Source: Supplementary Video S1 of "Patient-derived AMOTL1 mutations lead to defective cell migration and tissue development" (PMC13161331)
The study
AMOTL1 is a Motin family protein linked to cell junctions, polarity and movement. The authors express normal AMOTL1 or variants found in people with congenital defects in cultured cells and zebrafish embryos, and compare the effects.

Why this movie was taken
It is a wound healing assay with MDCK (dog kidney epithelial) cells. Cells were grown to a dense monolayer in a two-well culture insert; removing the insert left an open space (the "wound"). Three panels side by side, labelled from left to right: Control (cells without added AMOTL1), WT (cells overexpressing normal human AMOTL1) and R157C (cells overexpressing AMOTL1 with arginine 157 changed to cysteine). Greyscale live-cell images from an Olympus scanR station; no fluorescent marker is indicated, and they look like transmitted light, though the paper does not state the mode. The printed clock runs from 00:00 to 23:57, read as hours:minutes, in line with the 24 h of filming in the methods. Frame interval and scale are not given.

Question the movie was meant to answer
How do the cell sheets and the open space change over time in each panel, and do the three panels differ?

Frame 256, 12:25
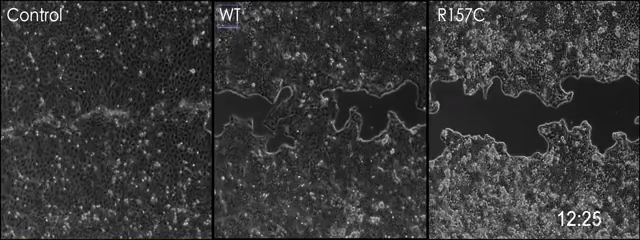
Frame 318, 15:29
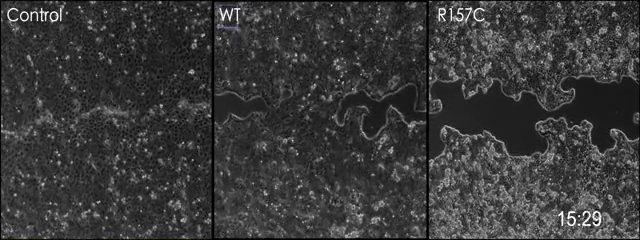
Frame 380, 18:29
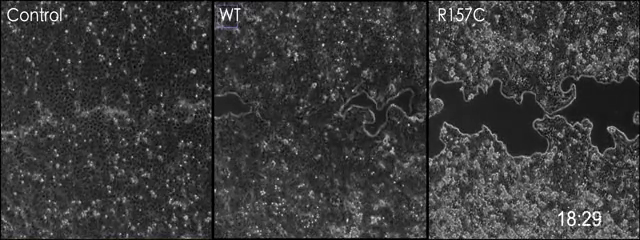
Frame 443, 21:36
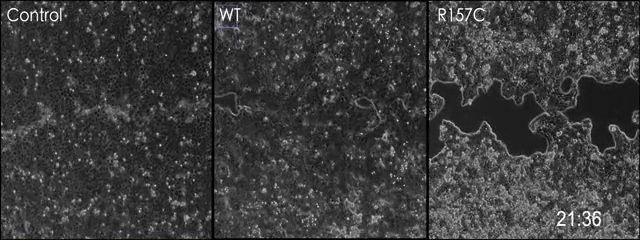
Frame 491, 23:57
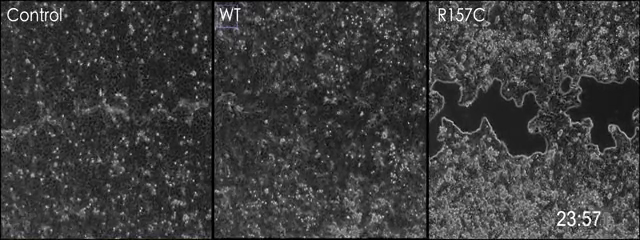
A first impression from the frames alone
R157C cells build a convincing bridge, but the bridge hardly recruits the neighbouring margins. Seen: the lobes touch at about 18:00 to 18:30, the bright rim between them breaks up by 21:36 to 23:57 and cell texture becomes continuous, while the bays shrink only slowly. In control, contact at about 09:00 is followed by closure of almost the whole strip within about 3.5 h. Inference: recognition and merging of opposing edges may be largely intact while protrusion along free edges, or spread of activation along the margin, is defective. Geometry is a confound: the R157C margins on either side are much further apart at contact than the control margins were.

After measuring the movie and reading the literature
Mutant cell sheets join but keep closing slowly
In the one field filmed, two lobes of R157C cells merge over about three hours while the gap beside them closes as slowly as it did before they touched; overall edge speed does not rise sharply at contact in any of the three panels, so general slow advance explains most of it, though cause is untested.

Three tests the question needs cannot be run here: replicate R157C bridges, matched culture age and a junction marker. There is one field per line and one central R157C bridge.

What the reader saw is real. The R157C lobes touch at about 18.5-19 h, the bright line between them fades over about three hours, and cell texture becomes continuous. The open area meanwhile falls only 18% in 5.4 h.

Control is a poor comparison. When its sheets first touch, the remaining strip has a median height of 11 px and its edges already move at nearly 4 px/h. WT is much better: it also bridges centrally, at about 8 h, with a median gap of 39 px against 37 px in R157C and nearly equal open area. WT then loses 62% of its open area in 5.4 h.

The main question is whether contact changes anything. Whole-gap edge speed after contact divided by speed before is 0.96 in control, 0.96 in WT and 0.74 in R157C; the R157C value lies inside that panel's spread at other times, 0.51-1.30. Thus 0 of 3 panels show a sharp overall rise, and R157C was slow for hours before contact. Its slow bays are mainly its slow edges, the paper's own finding (Fig. 4B-D), continued beyond 18 h.

Several measurements go against this. Edges 25-50 px from the WT bridge rise from 1.14 to 1.45 and 1.86 px/h after contact; R157C edges there go from 0.31 to 0.08 and 0.23. That is what failed recruitment would look like. Control shows no rise, and the WT zone had been at 1.46 earlier, so I keep it at about 10%. R157C is not slow from the start: its first two hours average 1.67 px/h against 1.59 in WT. At matched clock time, 8-11 h, WT is only about 1.6-2.9 times faster, so ageing or crowding may contribute.

Bridge widening divided by edge speed is similar, 6.6 in R157C and 4.6-6.5 in WT. This permits near-normal merging but does not show it: loss of a bright rim is not a junction, and the paper finds disrupted ZO-1 at the R157C edge (Fig. 3E). The nearest other paper opened, on MDCK gap shape, finds concave edges faster; it may explain faster corners, which were already faster before contact in R157C.

Seen: slow edges, merging texture, no overall step. Untested: why, and whether any other R157C bridge behaves this way.

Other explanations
1. Contact fails to recruit the neighbouring margin in R157C (about 10%). For: 25-50 px zone rises after contact in WT, not in R157C. Against: 1 bridge each; no rise in control (3.37 to 3.29, 3.15); whole-gap speed steps up in 0 of 3 panels; WT rise only returns to and then passes its earlier 1.46, and includes a bay that closes from several sides.
2. Culture age, crowding or health of the R157C culture as main cause (about 10%). For: contact at 18 h, speed declines after the first hours, rounder bright cells. Against: same-clock WT is still faster; paper's n = 5 shows the same trend (Fig. 4B).
3. Geometry alone (about 3%). For: control gap is only 11 px at contact. Against: WT 39 px and R157C 37 px but very different closure.
4. Segmentation or display artefact (about 2%). R157C zone values hold under five settings; WT values only under the strictest, because looser masks leak into tissue.
Separate claim, merging nearly normal while migration is slow (about 20%): rim loss in 3-4 h against 2-3 h in WT, and widening divided by edge speed 6.6 against 4.6-6.5, fit. But rim loss is not a junction, and Fig. 3E shows disrupted ZO-1 at the R157C edge.

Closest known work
PMC13161331 (opened; source, nearest): same cells and assay, reports slow and poorly directed R157C migration. Left as new: only the before-and-after-contact measurement in one field per line.
PMC4510701 (opened, passages): MDCK gap closure; edge curvature sets local speed, concave faster. Differs: no AMOTL1, no opposed fronts meeting.
PMC3053312 (opened, passages): model in which crawling MDCK cells can close wounds without added signalling. Differs: a model, no AMOTL1 or bridges; it does not rule out signalling.
PMC7614165 (not opened, search entry only): zippering from a fusion point in mouse neural tube.

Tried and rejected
My earlier wording that R157C is slow everywhere: rejected, as its first 2 h match WT. Claim that R157C margins 25-50 px away newly stall: rejected, 0.13-0.33 px/h before and 0.03-0.29 after across settings. Enclosed holes as a size-matched test: R157C hook hole 48 to 38 px in 3.1 h, WT loop 124 to 16 px in 7.6 h, control 459 to 95 px in 1.4 h; sizes unequal and small, so not used, though the R157C hole is the slowest and this gives no support to normal fusion. Automatic neck detection gave contact at about 16 h because it counts rims; contact time was taken from frames instead.

